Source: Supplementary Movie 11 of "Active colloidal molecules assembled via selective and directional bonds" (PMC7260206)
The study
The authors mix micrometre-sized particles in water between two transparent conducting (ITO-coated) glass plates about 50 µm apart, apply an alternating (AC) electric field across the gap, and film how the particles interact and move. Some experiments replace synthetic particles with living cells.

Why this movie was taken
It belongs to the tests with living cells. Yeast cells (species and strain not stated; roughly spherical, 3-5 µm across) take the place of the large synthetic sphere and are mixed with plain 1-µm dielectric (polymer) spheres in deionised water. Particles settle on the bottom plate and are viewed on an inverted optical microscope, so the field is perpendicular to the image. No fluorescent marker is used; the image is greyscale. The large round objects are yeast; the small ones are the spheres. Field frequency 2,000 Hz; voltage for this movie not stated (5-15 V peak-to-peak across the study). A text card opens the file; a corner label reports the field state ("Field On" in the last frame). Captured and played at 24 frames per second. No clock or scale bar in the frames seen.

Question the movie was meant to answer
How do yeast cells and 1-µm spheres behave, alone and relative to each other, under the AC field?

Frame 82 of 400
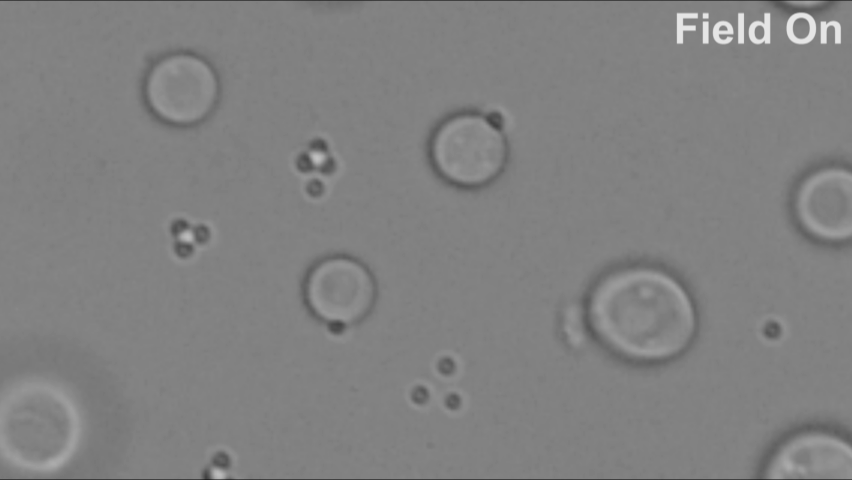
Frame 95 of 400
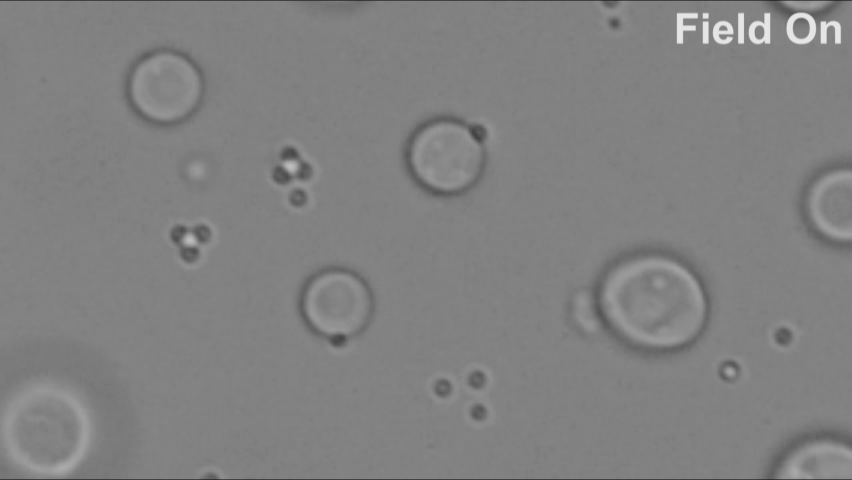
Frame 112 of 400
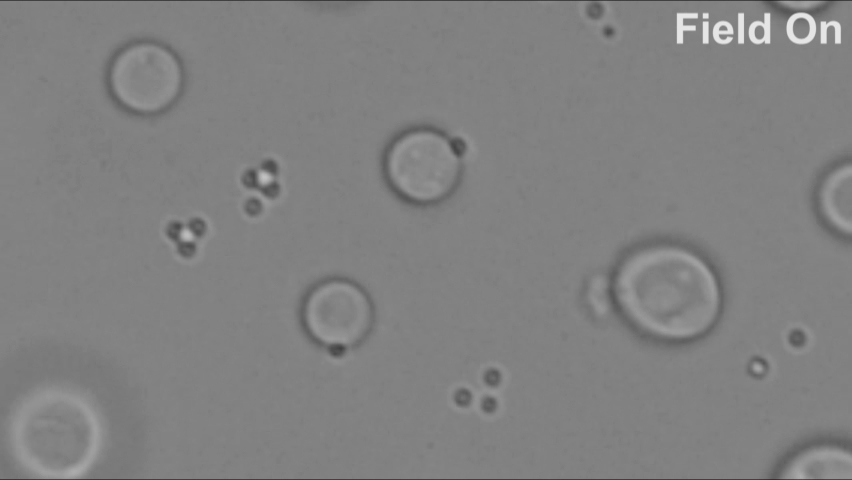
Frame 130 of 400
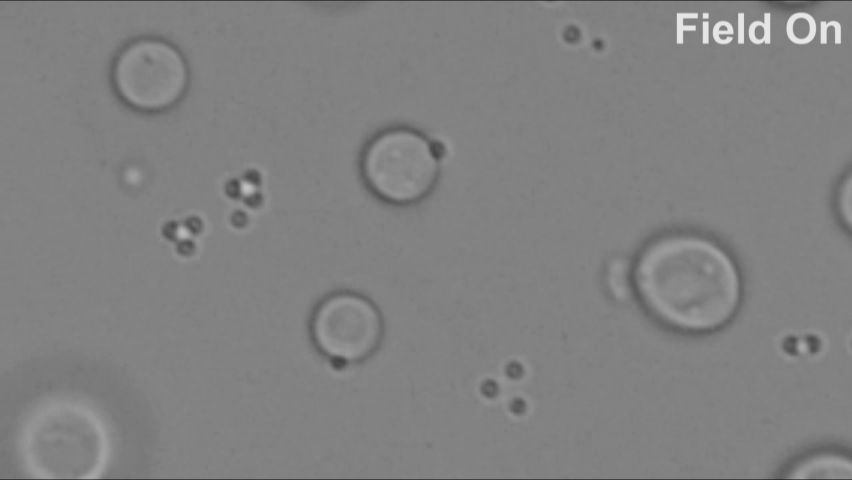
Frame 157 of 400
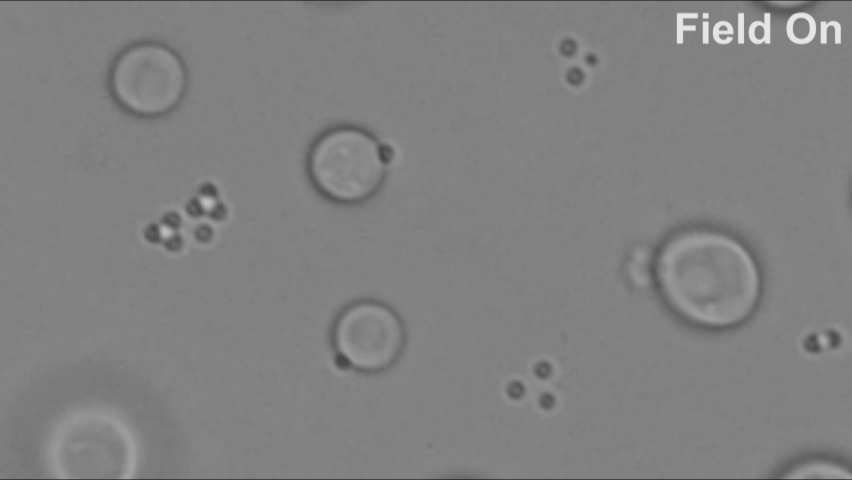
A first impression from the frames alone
All three asymmetric cells turn the same way (net clockwise as viewed), and two of them further than Brownian rotation would allow. Seen: the upper cell's sphere goes from the upper right of the rim through the right to the bottom (frames 82-267, roughly 130-140°), then partly back. The lower cell's sphere goes from the bottom to the left (frames 82-400, roughly 90°, with reversals). The oval cell's attachment goes from the left over the top to the upper right (about 150-160°, little backtracking). Headings follow: the upper pair curves from left to up, and the oval cell makes a U-turn. Estimate from Stokes-Einstein in bulk water: a 4-µm sphere should rotate about 30° rms in 8 s and a cell the size of the oval one about 30° rms in 13 s, less near a wall. The upper and oval turns are therefore several times thermal; the lower one is only about twice. Inference: a torque acts as well as a thrust, so these may be weakly chiral swimmers, for example through off-axis contact or uneven wall charge. A regional vortex is the main rival. The notes record each rotation but not the shared sense. Three cells agreeing has a one-in-four chance by luck.

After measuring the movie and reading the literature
Two loaded yeast cells turn beyond thermal jitter
In an alternating electric field, 2 of 3 yeast cells carrying a small off-centre attachment turned bodily by about 120 and 165 degrees, more than thermal jitter should allow, but why they turn is untested and a common turning direction is not supported.

What is missing comes first: there is no field-off footage of this mixture and only three loaded cells, so the cause of turning is untested.

A yeast cell with one 1-µm sphere on its rim swims cell first. The first reader saw three cells with off-centre partners turn clockwise and proposed a torque and weak chirality.

The turns are real. The upper pair's sphere swings 139° clockwise, then partly back; the lower pair's ends 83° clockwise; the oval cell turns 145-173°. A sphere moving round the rim need not mean the cell turns, so I tracked the cells' internal texture, masking the sphere and recovering a known test rotation. The upper body turns 115-129° in step with its sphere (r = 0.97) and the oval body 163-170°. In the lower pair the sphere slid ahead of the cell and the body turn is ill-determined.

Against thermal rotation, 2 of 3 cells stand out: upper and oval turn 3.9 and 7.5 times the Stokes-Einstein rms, and 3.6-7.2 times that implied by their own jitter. Judged by sphere bearing alone, the upper pair reaches only 2.3. The lower pair is compatible with chance.

A vortex is now excluded as the cause: tracers near the upper pair rotate the other way (-4.7 deg/s) and those near the oval cell barely rotate (+0.5), against about +12 for the cells. Travel follows the sphere-to-cell axis within about 5° on average, so paths bend because bodies turn. Off-axis thrust on an irregular cell fits best, but this is inference. Against it, rotation is episodic, does not follow speed, and an untagged cell in Movie 13 turned by up to 92° in 10 s, at weak significance. Neighbour torques also remain possible.

A common sense is not supported. Two significant turns agreeing is a coin toss. Polymer clusters in Movie 1 ended at +237, +36, -81 and +9°, the yeast-patchy pair in Movie 13 revolved anticlockwise, and a lone cell here turned anticlockwise by 34°.

The paper reports forward propulsion only for this mixture, with straight arrows (Fig. 6b). Yet its Fig. 1b already plots curved paths of plain polymer dimers, its Fig. 3 explains steering by off-centre thrust, and its supplement notes that cells are irregular. Asymmetric clusters rotating in AC fields are known.

So the observation is confirmed, non-thermal turning holds for two of three cells, its cause is open, and common handedness is not supported. It is a modest case of a known kind.

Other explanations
1) Regional or local vortex. Tested and rejected: global tracer rotation -1.1±0.3 deg/s; local values above have opposite sign (upper) or about zero (oval). About 3%.
2) Torques from neighbours, such as the lower pair passing between the other two. For: episodic turning; oval and lower-sphere one-second turns correlate at r = -0.72, p = 0.03 (one of four pairs tested). Against: upper-oval r = 0.19, p = 0.62; upper-lower r near 0. Not excluded, about 25%.
3) Thermal rotation. Poor for upper and oval (z 3.6-7.5 by body), adequate for lower (z 1.5-2.1). By sphere bearing the upper pair is only z 2.3. About 10%, allowing for scale and for cells chosen after the fact.
4) Sphere sliding round a still cell. Rejected for the upper pair, partly true for the lower pair. Polymer clusters in Movie 1 have bearing D of 0.09-0.27 rad²/s, so ligand bearing alone does not measure torque.
5) Intrinsic turning of yeast without an attachment (uneven wall charge or shape). Not excluded: one lone cell in Movie 13 gave -34 to -92° in 10 s by lag (t to -2.1), another -24 to -32° in 6 s (t to -2.6); the other four |t| up to 1.4. About 12%.
6) Common chirality. Two significant turns agreeing is a one-in-two chance, and other movies show no common sense.

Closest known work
Nearest, opened: the source paper PMC7260206. Same: off-centre thrust turns patchy clusters, and plain polymer dimers follow curved paths (Figs 1b, 3). Differs: the body rotation of a yeast carrying a plain sphere is not reported. What is left as new is one measured rigid turn in a yeast-sphere pair plus one in an oval cell whose attachment is unidentified.
PMC8928473 (opened, passages): review citing Ma et al. 2015 PNAS, where cluster asymmetry in AC fields sets rotation; Ma et al. (PMC4443365) not opened.
PMC13154922 (opened, passages): Janus swimmers in an AC field turn chiral with no preferred sense; needs a dense bath.
PMC3988152 (opened, passages): human cells self-rotate in a non-rotating AC field, but near the crossover frequency above electrode edges.
PMC6561940, PMC8279480 (abstracts only): metal patches of low symmetry give curved or helical paths.

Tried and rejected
Global vortex and local vortex. Co-bursting of rotation: upper and oval not correlated. Speed-driven torque within a track: no correlation. Lone cell A in this movie: totals from 0 to -116° with the setting, unusable. Lone cell B: stable -33 to -35° in 3.3 s, anticlockwise, under about twice thermal by my estimate. Movie 12 yeast-E. coli: bacteria shift and detach, no rigid turn readable; its two tracked objects gave small or poorly correlated turns. Failed scripts: checks, rerun as 15 and 30. MOESM8 (listed as Movie 5, cards show the 1.45-µm oscillation test) and MOESM9 were viewed, not measured.

